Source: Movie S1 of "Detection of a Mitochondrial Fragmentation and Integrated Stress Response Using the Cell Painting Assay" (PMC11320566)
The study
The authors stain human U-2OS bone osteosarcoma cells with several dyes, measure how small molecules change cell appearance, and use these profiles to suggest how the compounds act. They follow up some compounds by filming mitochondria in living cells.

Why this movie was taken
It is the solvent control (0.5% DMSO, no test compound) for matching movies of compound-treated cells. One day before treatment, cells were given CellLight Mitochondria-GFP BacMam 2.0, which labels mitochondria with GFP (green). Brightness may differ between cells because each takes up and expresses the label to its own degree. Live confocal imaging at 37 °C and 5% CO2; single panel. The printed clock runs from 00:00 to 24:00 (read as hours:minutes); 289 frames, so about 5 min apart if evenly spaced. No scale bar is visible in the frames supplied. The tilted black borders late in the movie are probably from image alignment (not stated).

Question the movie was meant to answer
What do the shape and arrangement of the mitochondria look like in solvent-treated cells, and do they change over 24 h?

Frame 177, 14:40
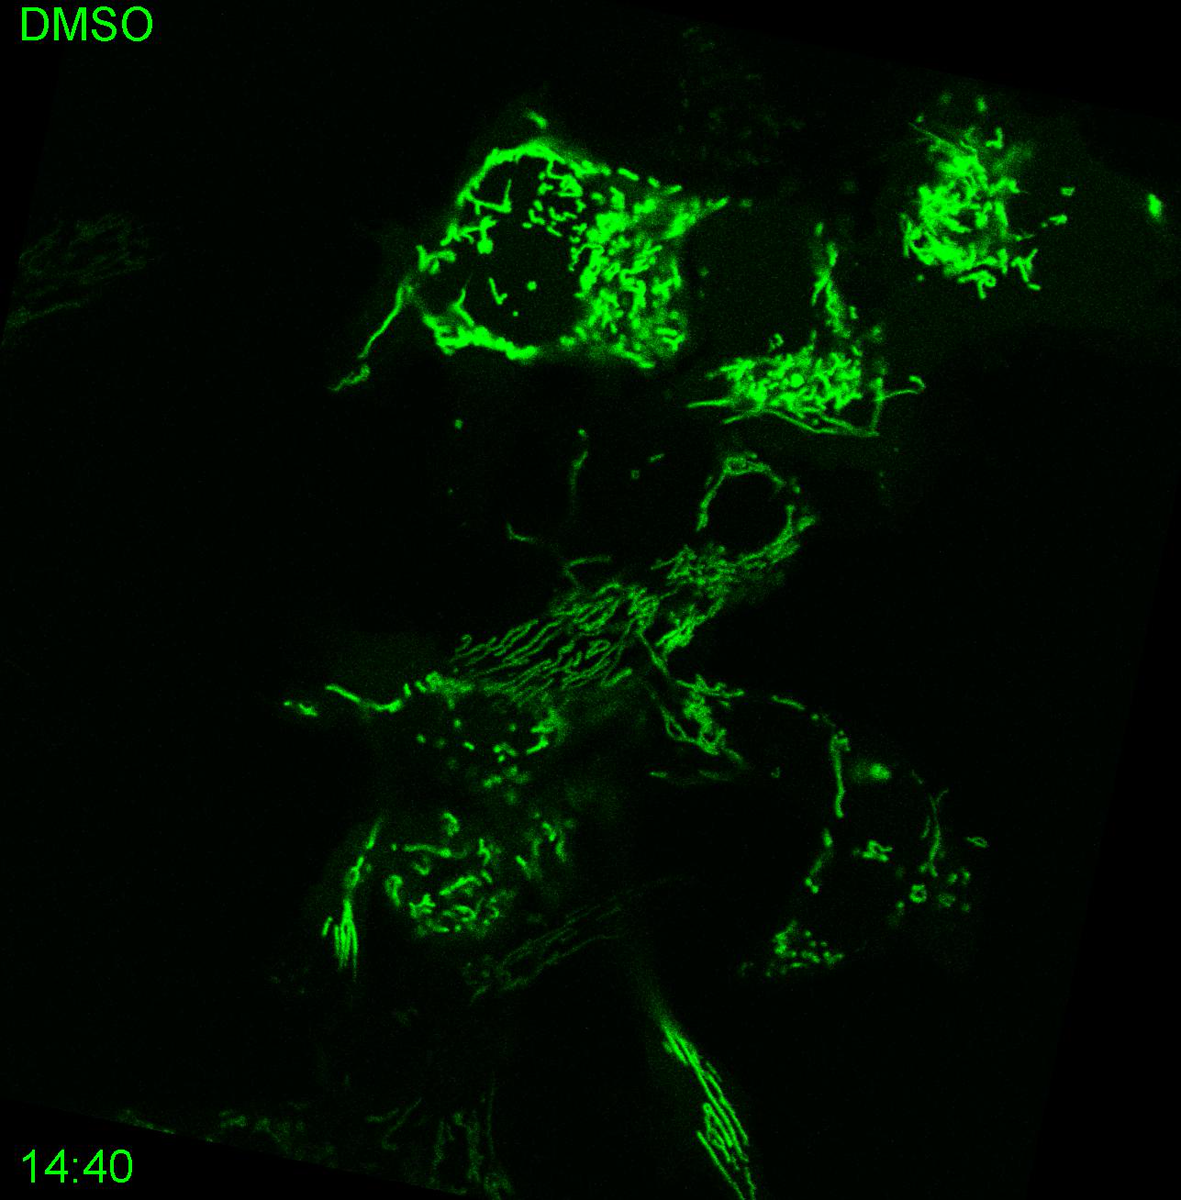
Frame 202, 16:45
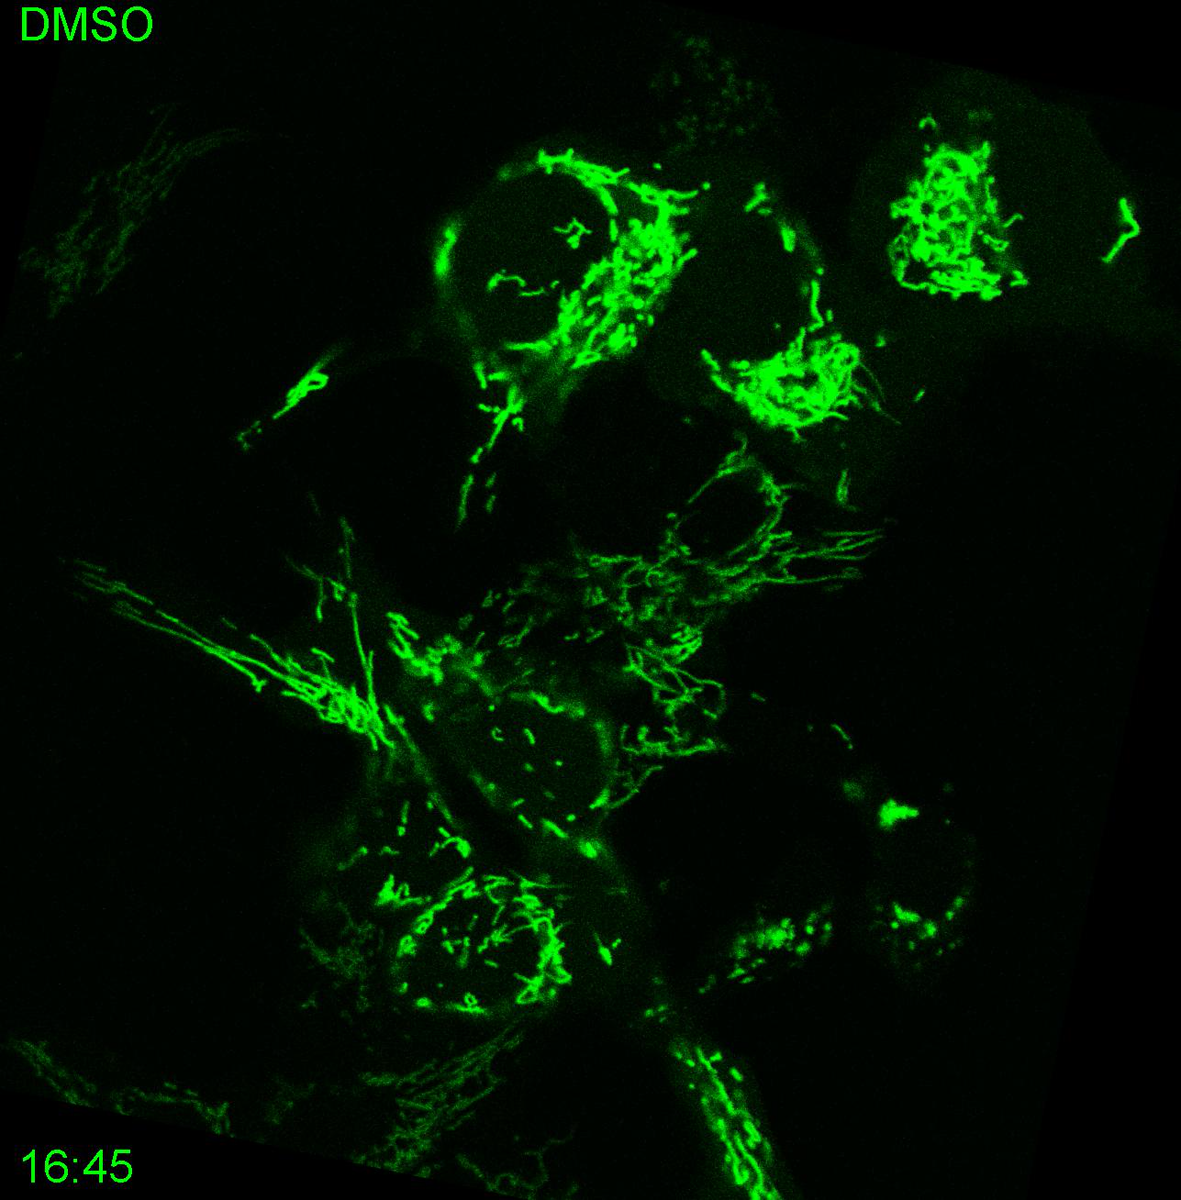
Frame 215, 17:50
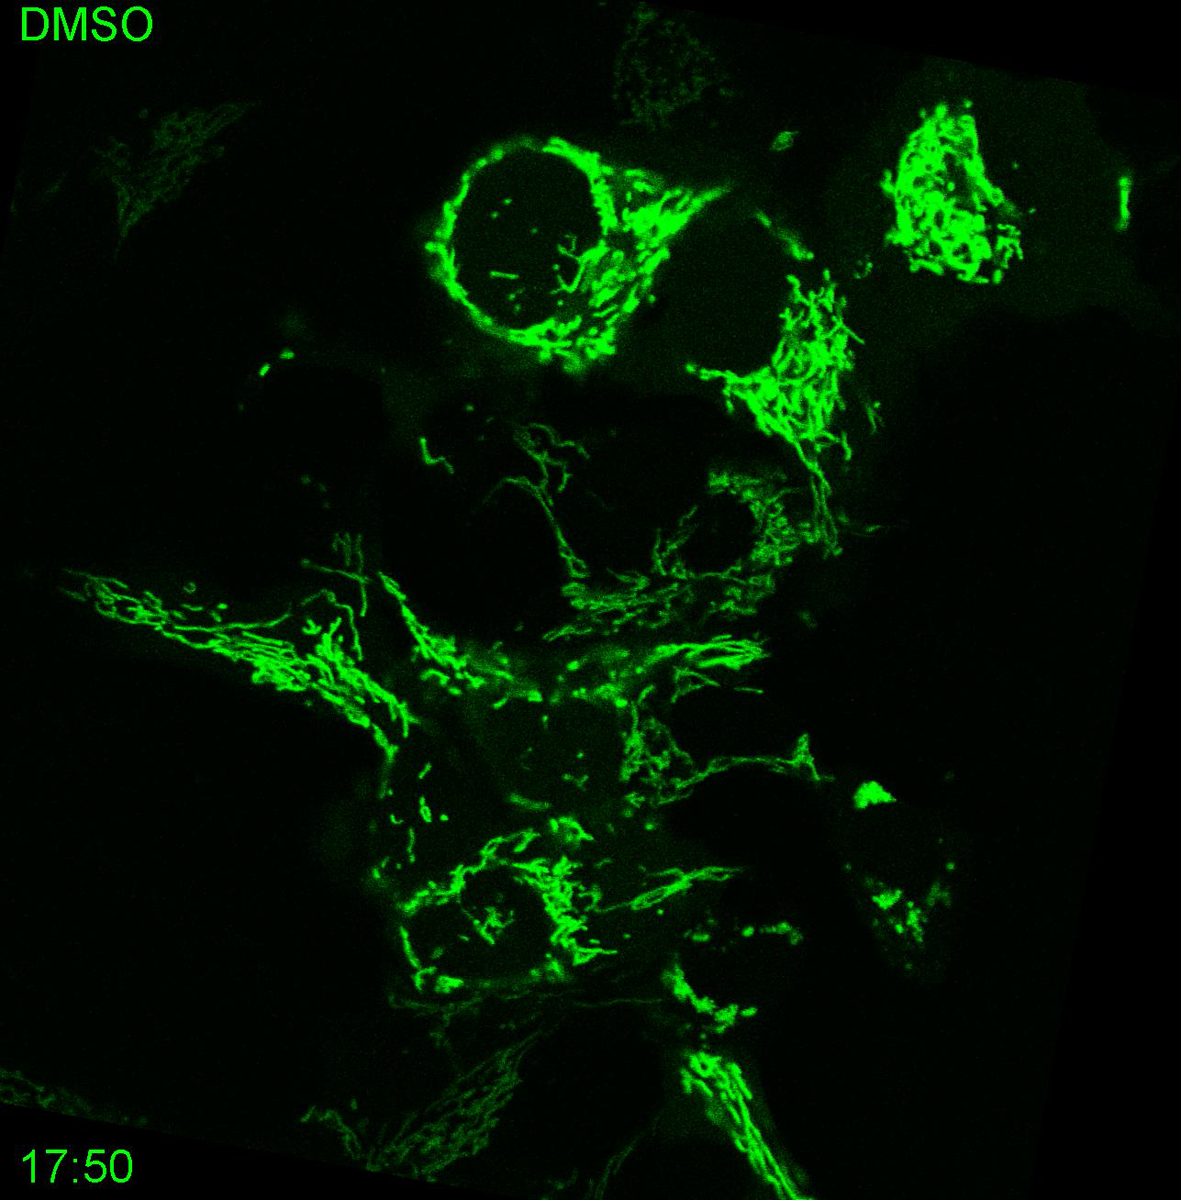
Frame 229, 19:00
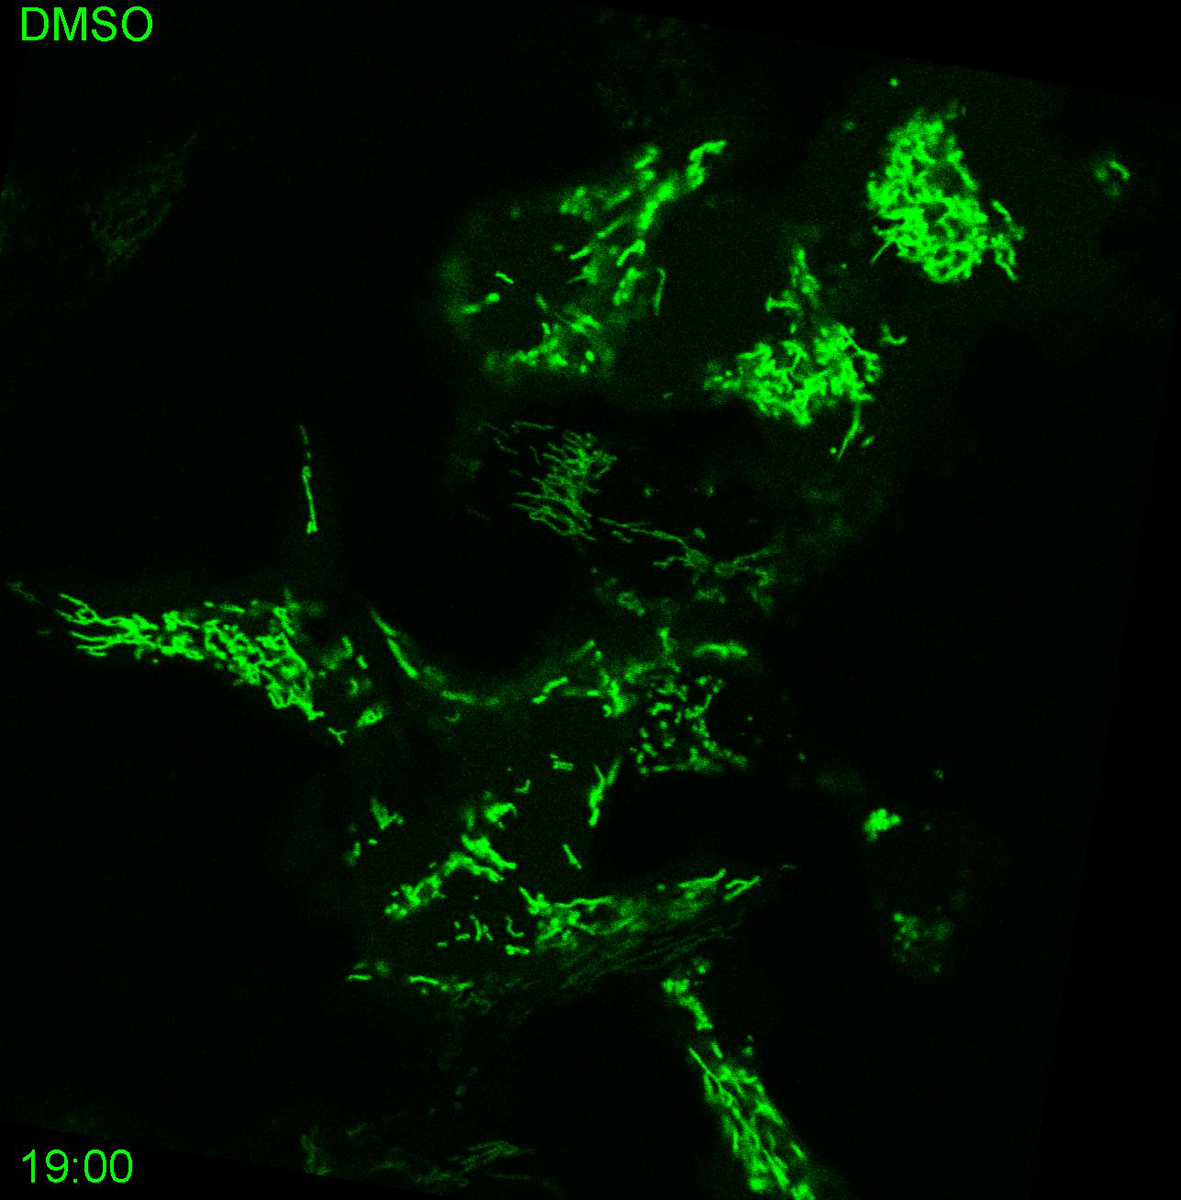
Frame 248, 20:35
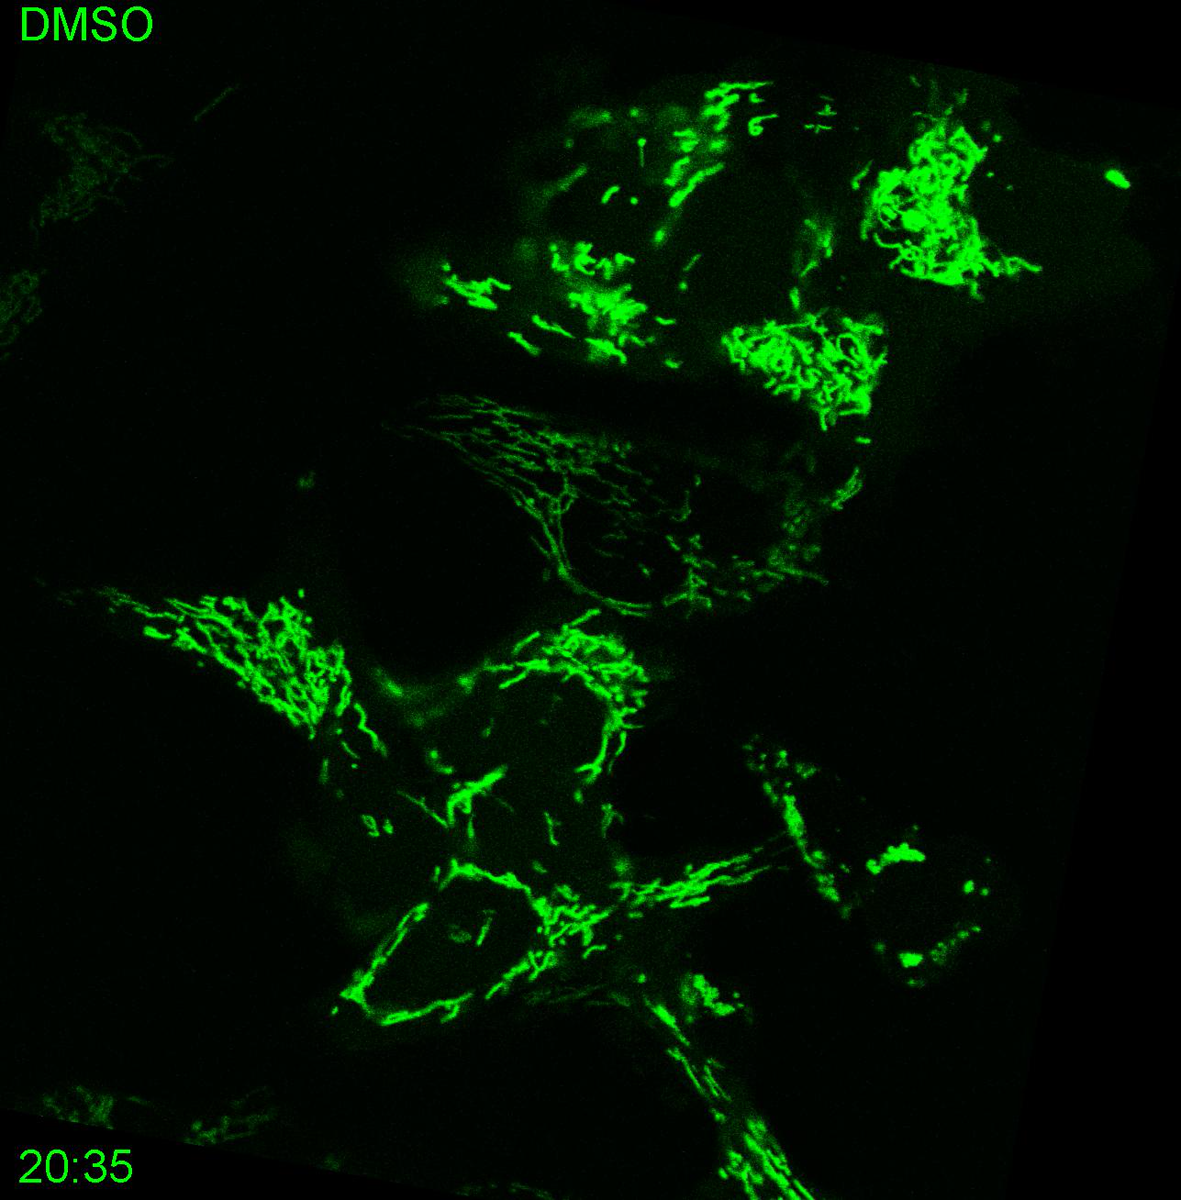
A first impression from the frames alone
Mitochondrial fragmentation may pass between connected cells in sequence. Cells in this group do not fragment together. By 16:45 one is clumped and another holds short pieces, while a third keeps a mesh. At 17:45–18:30 that third cell extends tubules along a thin bridge right up to the clumped cell, and soon afterwards it fragments; cells without such a visible link stay tubular. The order is seen. A signal passed by contact, such as calcium, ROS, a death signal or mechanical pull, is inference. Shared lineage or shared vector toxicity would also produce neighbours that fail one after another.

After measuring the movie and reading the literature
Touching cells fragment mitochondria hours apart; relay untested
In one untreated control movie, three touching cells break up their mitochondria hours apart, but the last had touched a damaged neighbour for over six hours first, and three other cells touching damaged ones stayed tubular, so a signal passed by contact is not supported.

The tests that could show a signal passing between cells (cutting the bridge, blocking gap junctions, a membrane or death label, many fields) cannot be run on this movie. What can be checked is order, timing and contact, in one group of three cells.

The order is real. Each cell has its own nucleus-like oval. The right cell has short mitochondria from at least 12:25, the lower cell shortens over the next two hours, and both are beads or clumps by about 15:00. The upper cell keeps a tubular mesh until 18:40 and beads between 18:45 and 19:00. Mean object length halves, from 24.5 to 12.2 pixels. Several other regions also dip then, one nearly as much, so focus contributes; but the beads are sharp and outlast the dip.

The suggested cause fails on timing. The upper cell does not reach out at 17:45. Haze joins it to its neighbour in 25 of 25 sampled frames from 12:25 on, and their broad border only later thins to a thread. Contact with a fragmented cell preceded its collapse by more than six hours.

It also fails outside the group. Five cells touch an already fragmented one. Two fragment, both members of the trio. Three do not: a process touching the clumped cell for 3.6 hours, a leg lying beside the detached lower cell, and the lower-group cell abutting the beaded upper one. The leg shortens slightly, mostly before contact. Two of two against none of three cannot separate a private signal from a shared burden.

Nor does the bridge look like an open channel: nuclear haze stays higher in the right cell than in the upper one for over five hours, though thickness could contribute.

The simplest reading, which is inference, is three unhealthy neighbours each crossing a threshold. Under ciclopirox, a common cause, neighbours also fragment hours apart. A minutes-long burst in one cell is known from apoptosis, but no death marker exists here, and the authors' bulk DMSO wells show little death signal (Figure S5), which does not help this reading.

The paper says only that DMSO mitochondria are elongated and pictures tubular cells. Damage passing between neighbours is already published, with targeted injury and coupling blockers. What is left as new is small: one trio of solvent-control cells fragmenting spontaneously and out of step. Tension on the thread, or a signal private to the trio, stays open and untested.

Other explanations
1. Contact-passed signal (calcium, ROS, death signal), about 8%. For: 2 of 2 in-group contacts fragmented after R. Against: contact precedes U's collapse by at least 6.3 h; 0 of 3 outside contacts fragmented. A slow signal selective for these three is not excluded. In a single plane, apparent contact may be overlap.
2. Mechanical tension as the border thins, about 10%. For: U's burst falls when the thread is thin, about frames 220-230. Against: L and R fragmented while broadly attached; the thread lasts to about frame 244.
3. One multinucleate cell coming apart, about 7%. For: shared borders, three ovals. Against: nuclear haze stays unequal for over 5 h (R about 7.0, U 5.0-5.7, L 5.6-6.4, background 4.0; R>U in every frame from 165, but only 5 of 8 in frames 157-164). Thickness or focus could contribute.
4. Focus or display artefact for U's burst, about 5%. For: several other regions dip too. Against: sharp beads are seen and outlast the dip.

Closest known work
Nearest opened: PMC4496347: focal photodynamic injury spreads apoptotic signals to neighbours within 1-3 h; a gap-junction blocker slows it. Same: neighbours failing after one cell. Differs: targeted trigger, many cells, death markers, coupling test.
PMC5680572 (opened): gap-junction-dependent calcium and independent ROS signals from a photo-stimulated cell, with slow neighbour death. Differs as above.
PMC6851089 (opened): rapid fragmentation follows 10-20 min of BAX recruitment in apoptosis. Same: a minutes-long burst in one cell. Differs: induced and BAX-labelled.
PMC11853634 (opened): laser exposure alters mitochondrial shape. Differs: red dyes, fibroblasts, pearl-necklace form.
Abstract only: PMC11947162 (ferroptosis through contacts), PMC5142513 (vector bystander effect through nanotubes).
Left as new: only that one trio of solvent-control U-2OS cells fragmented spontaneously and out of step.

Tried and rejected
First thought the mesh and bridge were a protrusion of R; three ovals and unequal haze argue against it. A loose-threshold metric merged beads and missed the change; a band-pass version recovers it and the ciclopirox control. Focus checked: contributes, insufficient alone. Contact counted across other touching cells; the box for U's neighbour rises from 12 to 28 px but mixes in out-of-focus and adjoining cells, so only the absence of fragmentation is used. Searches found no spontaneous contact-ordered fragmentation in control cells. Lineage could not be traced.

